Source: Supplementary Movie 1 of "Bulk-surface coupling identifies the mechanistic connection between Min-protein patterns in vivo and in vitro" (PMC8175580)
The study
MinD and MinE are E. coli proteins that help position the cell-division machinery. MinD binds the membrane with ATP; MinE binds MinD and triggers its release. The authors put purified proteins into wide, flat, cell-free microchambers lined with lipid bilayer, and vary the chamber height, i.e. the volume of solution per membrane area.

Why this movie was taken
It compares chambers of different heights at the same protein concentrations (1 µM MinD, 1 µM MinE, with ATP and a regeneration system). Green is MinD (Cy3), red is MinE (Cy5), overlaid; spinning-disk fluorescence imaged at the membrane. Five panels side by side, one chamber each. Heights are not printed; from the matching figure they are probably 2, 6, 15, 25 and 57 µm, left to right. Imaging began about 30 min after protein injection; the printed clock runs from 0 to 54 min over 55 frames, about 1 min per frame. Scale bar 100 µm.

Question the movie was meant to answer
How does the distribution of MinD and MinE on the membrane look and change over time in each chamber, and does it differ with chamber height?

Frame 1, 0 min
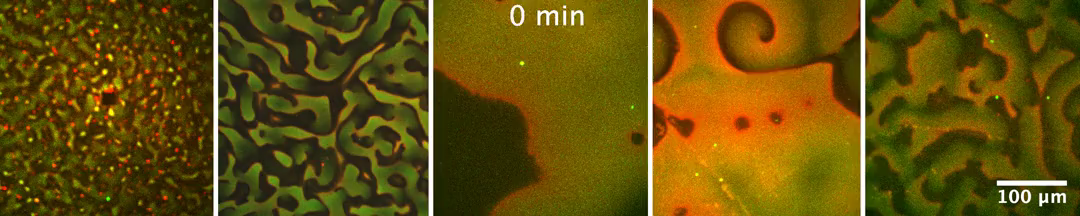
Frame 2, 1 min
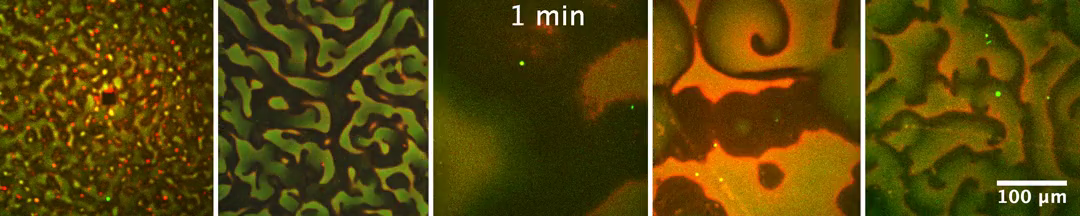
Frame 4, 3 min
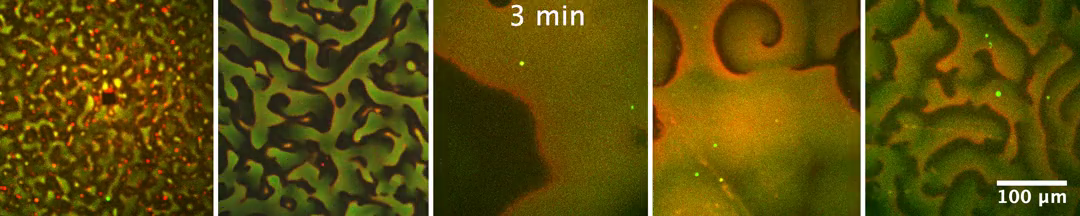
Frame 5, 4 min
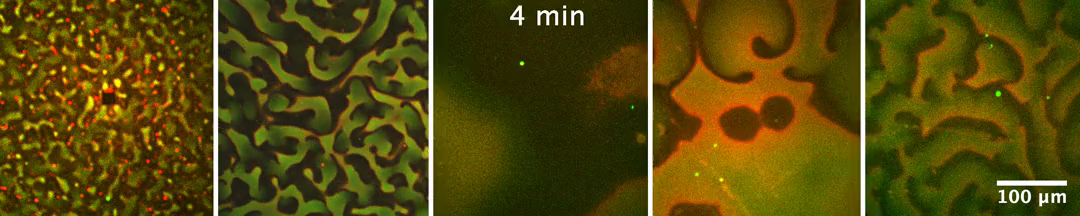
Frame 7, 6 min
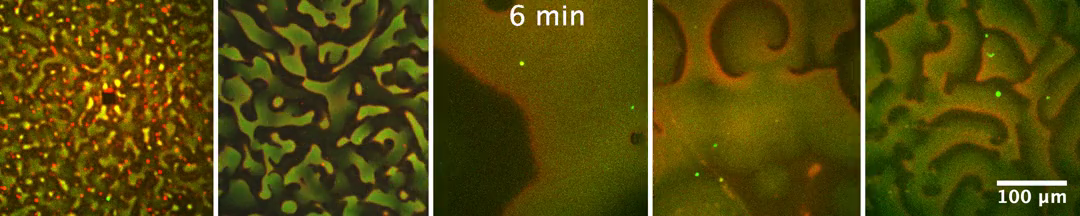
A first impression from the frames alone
Pattern scale is non-monotonic in chamber order, peaking in the middle chamber. Frames: pattern scale rises from small patches in the shallowest to worm-like domains in the second, jumps to field-wide sweeps or bands about 175 µm apart in the middle, then falls through the fourth's broken spirals to arcs about 46 µm apart in the tallest. Tempo order also changes: by the end the middle chamber's round (10-11 min) exceeds the second's (about 7 min) although its inferred height is greater. Inference: different transport modes may dominate, such as lateral redistribution in thin layers, near-uniform local oscillation at intermediate height, and waves supported by vertical bulk gradients in tall chambers. The jump between the second and middle chambers would mark a switch.

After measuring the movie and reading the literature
Min patterns are coarsest at intermediate chamber height
Min protein patterns are fine-grained in very thin chambers, broad at intermediate heights and narrow again in the tallest one, which the source paper already shows, plots and explains.

The decisive test of mechanism could not be made here: this movie shows one membrane, and the paper's two-membrane imaging includes none of the three lowest heights shown. What follows separates pattern, which I measured, from cause, which I did not.

The first reader saw that Min patterns do not simply coarsen or sharpen as chambers get taller. That is correct. The correlation half-width of MinD is 7, 7, 51, 21 and 10 µm from left to right, and MinE agrees. Dominant spacing is 33, 43, about 200 and 49 µm in panels 1, 2, 3 and 5. The tempo claim also holds: panels 2 and 3 start near 4 min per round and end at about 7.7 and 9.9 min.

Across the main movie and the paper's other E:D=1 movies opened, I counted 15 distinct fields. Broad patterns occur in 6 of 7 fields at 15-25 µm and in none of 8 at 2-8 or 57 µm. With illumination normalised it is 4 of 7 against 0 of 8. A simulation in the paper peaks in the same way, at 14 µm.

Several measurements count against a stronger reading. The second 15 µm field has half-width 26 µm, below two of five 25 µm fields, so a peak exactly in the middle chamber is not established. The 25 µm fields alone range from about 8-12 to 37 µm, and one condition in Movie 15 gives 8, 8 and 43 µm. Fig. 4D shows no field-filling state at its six heights. A sharp switch is therefore not supported; a broad, multistable range is.

The explanation proposed is the paper's own: lateral transport in thin layers, membrane-to-membrane oscillation at intermediate height, membrane-to-bulk oscillation in tall chambers. Synchrony between membranes supports it: in phase at 10 µm, antiphase peaking near 26 µm, mostly lost by 51 µm. Panel 3 behaves like phase waves, but that is one field.

None of this is new. Fig. 1C shows these chambers, Fig. 1D the simulated sequence, and Supplementary Fig. 10 plots wavelength and period against height. Two small leftovers remain. The supplement's sentence that homogeneous-oscillation period rises with height conflicts with its own heat map, though my peak intervals confirm the fall only from 8 to 25 µm. And chambers slow with age, most at 15 µm in 2 of 2 fields, while 2 of 15 fields speed up; ages were not matched and fuel use could explain it.

Verdict: a real observation, mostly well interpreted, that is the main result of the source paper.

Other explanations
(1) Exact peak position is a draw among coexisting states (about 65% likely to contribute). For: the five 25 µm fields range from about 8-12 to 37 µm and the two 15 µm fields are 55 and 26 µm; Movie 15 spans 8 to 43 µm in one condition. Against: no broad field in 8 at 2-8 and 57 µm.
(2) Ageing or fuel use (about 35% as contributor, under 10% as whole cause). For: panel 3 period and wavelength drift strongly. Against: the broad scale is present in frame 1.
(3) Display, illumination or bleaching artefact (under 5%). Against: both channels agree and panel 3 survives normalisation. For: normalisation lowers several other broad fields (panel 4 from 19 to 12 µm).
(4) Wrong height assignment (under 3%): panels match Fig. 1C in order and look.

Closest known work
Nearest: PMC8175580 (opened; the source). Same chambers, scale and period plotted by height, same mechanism; nothing of the reported finding is left as new beyond the single word 'non-monotonic'. PMC5217063 (passages opened): lateral confinement in chambers about 2.4 µm high reduces Min wavelength; height not scanned. PMC13116265 (passages opened): Min wavelength scales with artificial-cell size; closed curved geometry; cites the source. PMC9883515 (abstract only): bulk flow steers the patterns; a different control.

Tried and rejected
Zero-crossings of the raw autocorrelation: spoiled by uneven illumination. One Fourier period for panel 3 (7.2 min): mixes an early and a late period. Static-spot matching for shared fields missed that Movie 13's 25 µm tile is Movie 2's fourth panel; frame-1 matching found it and is used instead. Half-widths for Movies 2 and 15 in a check used a narrow strip or split panels, and for Movies 12 and 13 a different crop; all are replaced by the common crop of a check, which lowered Movie 13's 15 and 25 µm values from 37 and 43 to 26 and 24 µm. A first version of that script returned nothing.

